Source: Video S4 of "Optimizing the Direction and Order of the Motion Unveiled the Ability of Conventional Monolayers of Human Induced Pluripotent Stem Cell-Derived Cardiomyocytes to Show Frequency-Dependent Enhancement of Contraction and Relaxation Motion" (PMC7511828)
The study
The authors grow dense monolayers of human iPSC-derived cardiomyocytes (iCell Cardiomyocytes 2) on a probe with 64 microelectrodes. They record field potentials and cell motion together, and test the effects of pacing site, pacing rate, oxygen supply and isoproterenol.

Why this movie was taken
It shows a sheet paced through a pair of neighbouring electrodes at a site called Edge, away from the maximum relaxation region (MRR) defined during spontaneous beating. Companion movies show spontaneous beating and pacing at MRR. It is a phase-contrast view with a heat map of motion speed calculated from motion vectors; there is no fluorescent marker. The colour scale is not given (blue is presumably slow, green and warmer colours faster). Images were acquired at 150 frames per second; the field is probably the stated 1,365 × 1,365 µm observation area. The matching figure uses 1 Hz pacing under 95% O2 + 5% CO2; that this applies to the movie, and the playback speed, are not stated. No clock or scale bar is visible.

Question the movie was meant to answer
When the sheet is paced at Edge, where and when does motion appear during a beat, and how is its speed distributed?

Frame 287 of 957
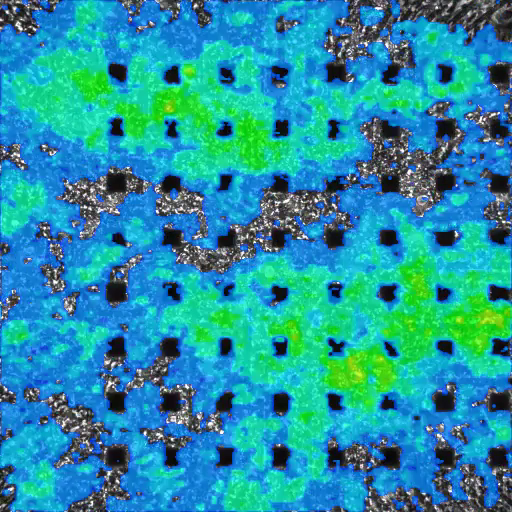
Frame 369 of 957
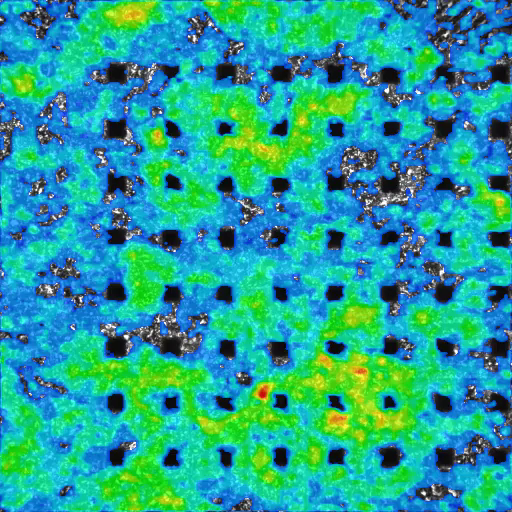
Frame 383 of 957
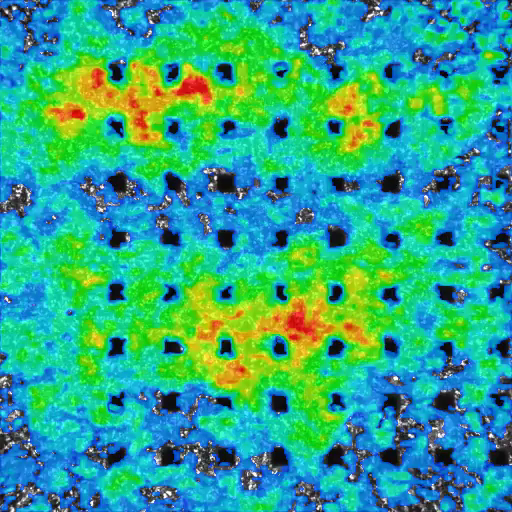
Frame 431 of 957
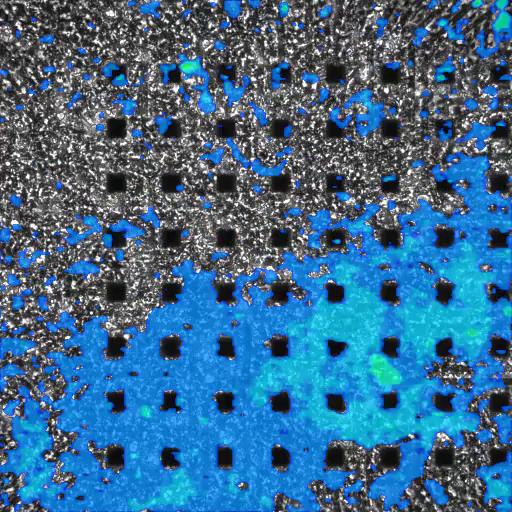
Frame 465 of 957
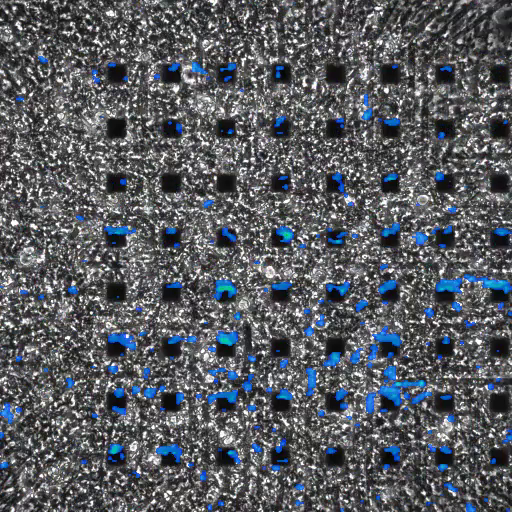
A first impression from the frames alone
Peak speed moves outward from the slow strip in both bands, first in relaxation and again in the return. Seen: at frame 325 the fastest cells lie close to the strip (about rows 1-2 on one side, rows 5-6 on the other). By 352 the fastest tissue is farther from the strip on both sides (beyond row 1; about rows 6-7). At 369 inner tissue near row 2 and outer tissue near row 7 both move. At 383 the inner positions are fast again while cells beyond the far band near row 8 are almost still, and by 406 the maximum has moved outward again. Inference: tissue near the strip reverses first and outer tissue follows, a phase lag rather than two bands recoiling in unison. The shift is about one electrode row over one or two map refreshes. If a refresh is at least two acquired images, this is much slower than electrical conduction in comparable monolayers, so viscoelastic spread or a gradient in calcium removal is more likely than the action potential front. It would also fit overshoot caused by outer tissue relaxing later. The notes recorded parts of this, but not the repeated symmetric outward order.

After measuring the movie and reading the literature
Relaxing heart-cell sheet overshoots, then recoils, inside first
In one sheet of human heart cells, tissue on both sides of a nearly still middle strip swings outward past its resting place as it relaxes, and in all five beats paced at Edge it turned back first near the strip and about 35 to 65 milliseconds later farther out.

The first reader saw, in a map of speed without direction, the fastest tissue step away from a slow strip twice in one beat. The lower band does so by about one electrode row in each sweep; the upper band moves only 0.2-0.3 row. No calcium, voltage or force was recorded, so any cause is untested. A plain relaxation wave from the centre is also not supported: half-relaxation time has no centre-first order.

Direction comes from the raw companion film of the same pacing. Both sides contract toward the strip, relax outward past rest, and then come back. The turn is inner-first on both sides in 5 of 5 Edge beats, by 2-4 samples or about 35-65 ms; 10 of 10 beats across three conditions agree. This meets the reader's own test. All come from one sheet. MRR pacing is the weakest case: the upper overshoot is close to nothing, and its outermost lower rows show no order. In the heat maps of Videos 2 and 3 the outward return is missing in three of four band-sweeps... specifically one in Video 2 and two in Video 3.

The reversal map in spontaneous beating resembles Edge pacing (rho 0.87), and Edge reversal is not ordered from the pacing site. The order is 10-40 times slower than conduction. An action-potential front is not the direct cause.

Of the reader's ideas, overshoot from late-relaxing outer tissue fits best. The centre is already stretched by 0.36 s while a band outside it is still shortened, in 5 of 5 beats, although that shortening could be passive. In a simple model, uniform timing never overshot (0 of 18), and longer outer tension gave overshoot with inner-first return in 21 of 54 settings. That shows it is sufficient, not that it happens.

One consequence is measured. Under Edge pacing 77-94% of the slow-phase path is return from overshoot, against 56-63% in the other conditions. The paper links this phase to the sodium-calcium exchanger.

The paper already states that spontaneous relaxation spreads from centre to periphery and may stretch the centre, and draws opposite signs for the two phases. It does not, in what I read, report the overshoot or the order of reversal. Its claim that paced relaxation starts at the pacing site is not directly tested here, and MRR half-relaxation weakly favours it. The result is a partly reported case of a known principle, useful as a caution on reading the slow phase.

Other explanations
1. Viscoelastic spread with uniform timing: delays outer tissue, but 0 of 18 model runs overshot (viscosity or friction up to 0.1 s). Nonlinear, 2-D or contraction-history effects untested. About 12%.
2. Irregular early and late patches plus geometry: outer points integrate strain over more tissue, so reversal time is non-local and need not be a travelling wave. Favoured by the patchy half-relaxation map. About 15%; it still needs unequal timing.
3. Activation delay: one-way, and 10-40 times faster than the observed order; reversal is not ordered from the Edge site. About 2%. A fixed repolarisation gradient is part of the favoured view, not excluded.
4. Display artefact: held frames and red saturation are real, but raw films show the same order. About 2%.
5. Out-of-plane or focus bias in optical flow: opposite signs on the two sides and return to rest argue against; not separately tested. About 4%.

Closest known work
Nearest, opened: PMC7511828 (source). Same sheet; spontaneous centre-to-periphery relaxation stated, sign change between phases drawn. Left as new: measured overshoot past rest, inner-first reversal on both sides with its lag, near-identical order under Edge pacing and spontaneous beating, and the share of the slow phase that is return from overshoot. PMC10716988 (passages opened): early-activated ventricular wall is 'rebound stretched' by late-activated wall; same principle of unequal timing, but in whole hearts, from electrical delay and in systole. Not opened, abstracts only: PMC10911597 (stretch rate and crossbridge detachment in relaxing trabeculae), PMC5754453 (joint motion and calcium video, a method that could test the cause). Eight searches of titles and abstracts (21, 22, 31, 32, 35, 36, 37, 39) found no such monolayer map; older or closed papers are not covered.

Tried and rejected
Radial order in half-relaxation: none (rho 0.02, 0.04, 0.06), so no simple relaxation wave from the centre. First toy model: one outward gradient of two failed to reverse throughout and amplitudes were too small; the wider sweep reached overshoot 1.41-1.89, but 33 of 54 outer-longer runs still lacked overshoot with inner-first order at all positions. Observed overshoot ratios vary from about 0.4 to 2. Direction opposed to the fast peak at the detected slow peak: 92-100% of speed in Video 6 (5 beats) but only 12% in Video 5 and 4% in Video 1; there the detector took a bump at 0.48 s, just after the trough, so that measure is unreliable for those films, and it does not support the claim there. Two Video 1 beats were skipped in a check for too few frames. Display artefact and electrical front: see rivals.

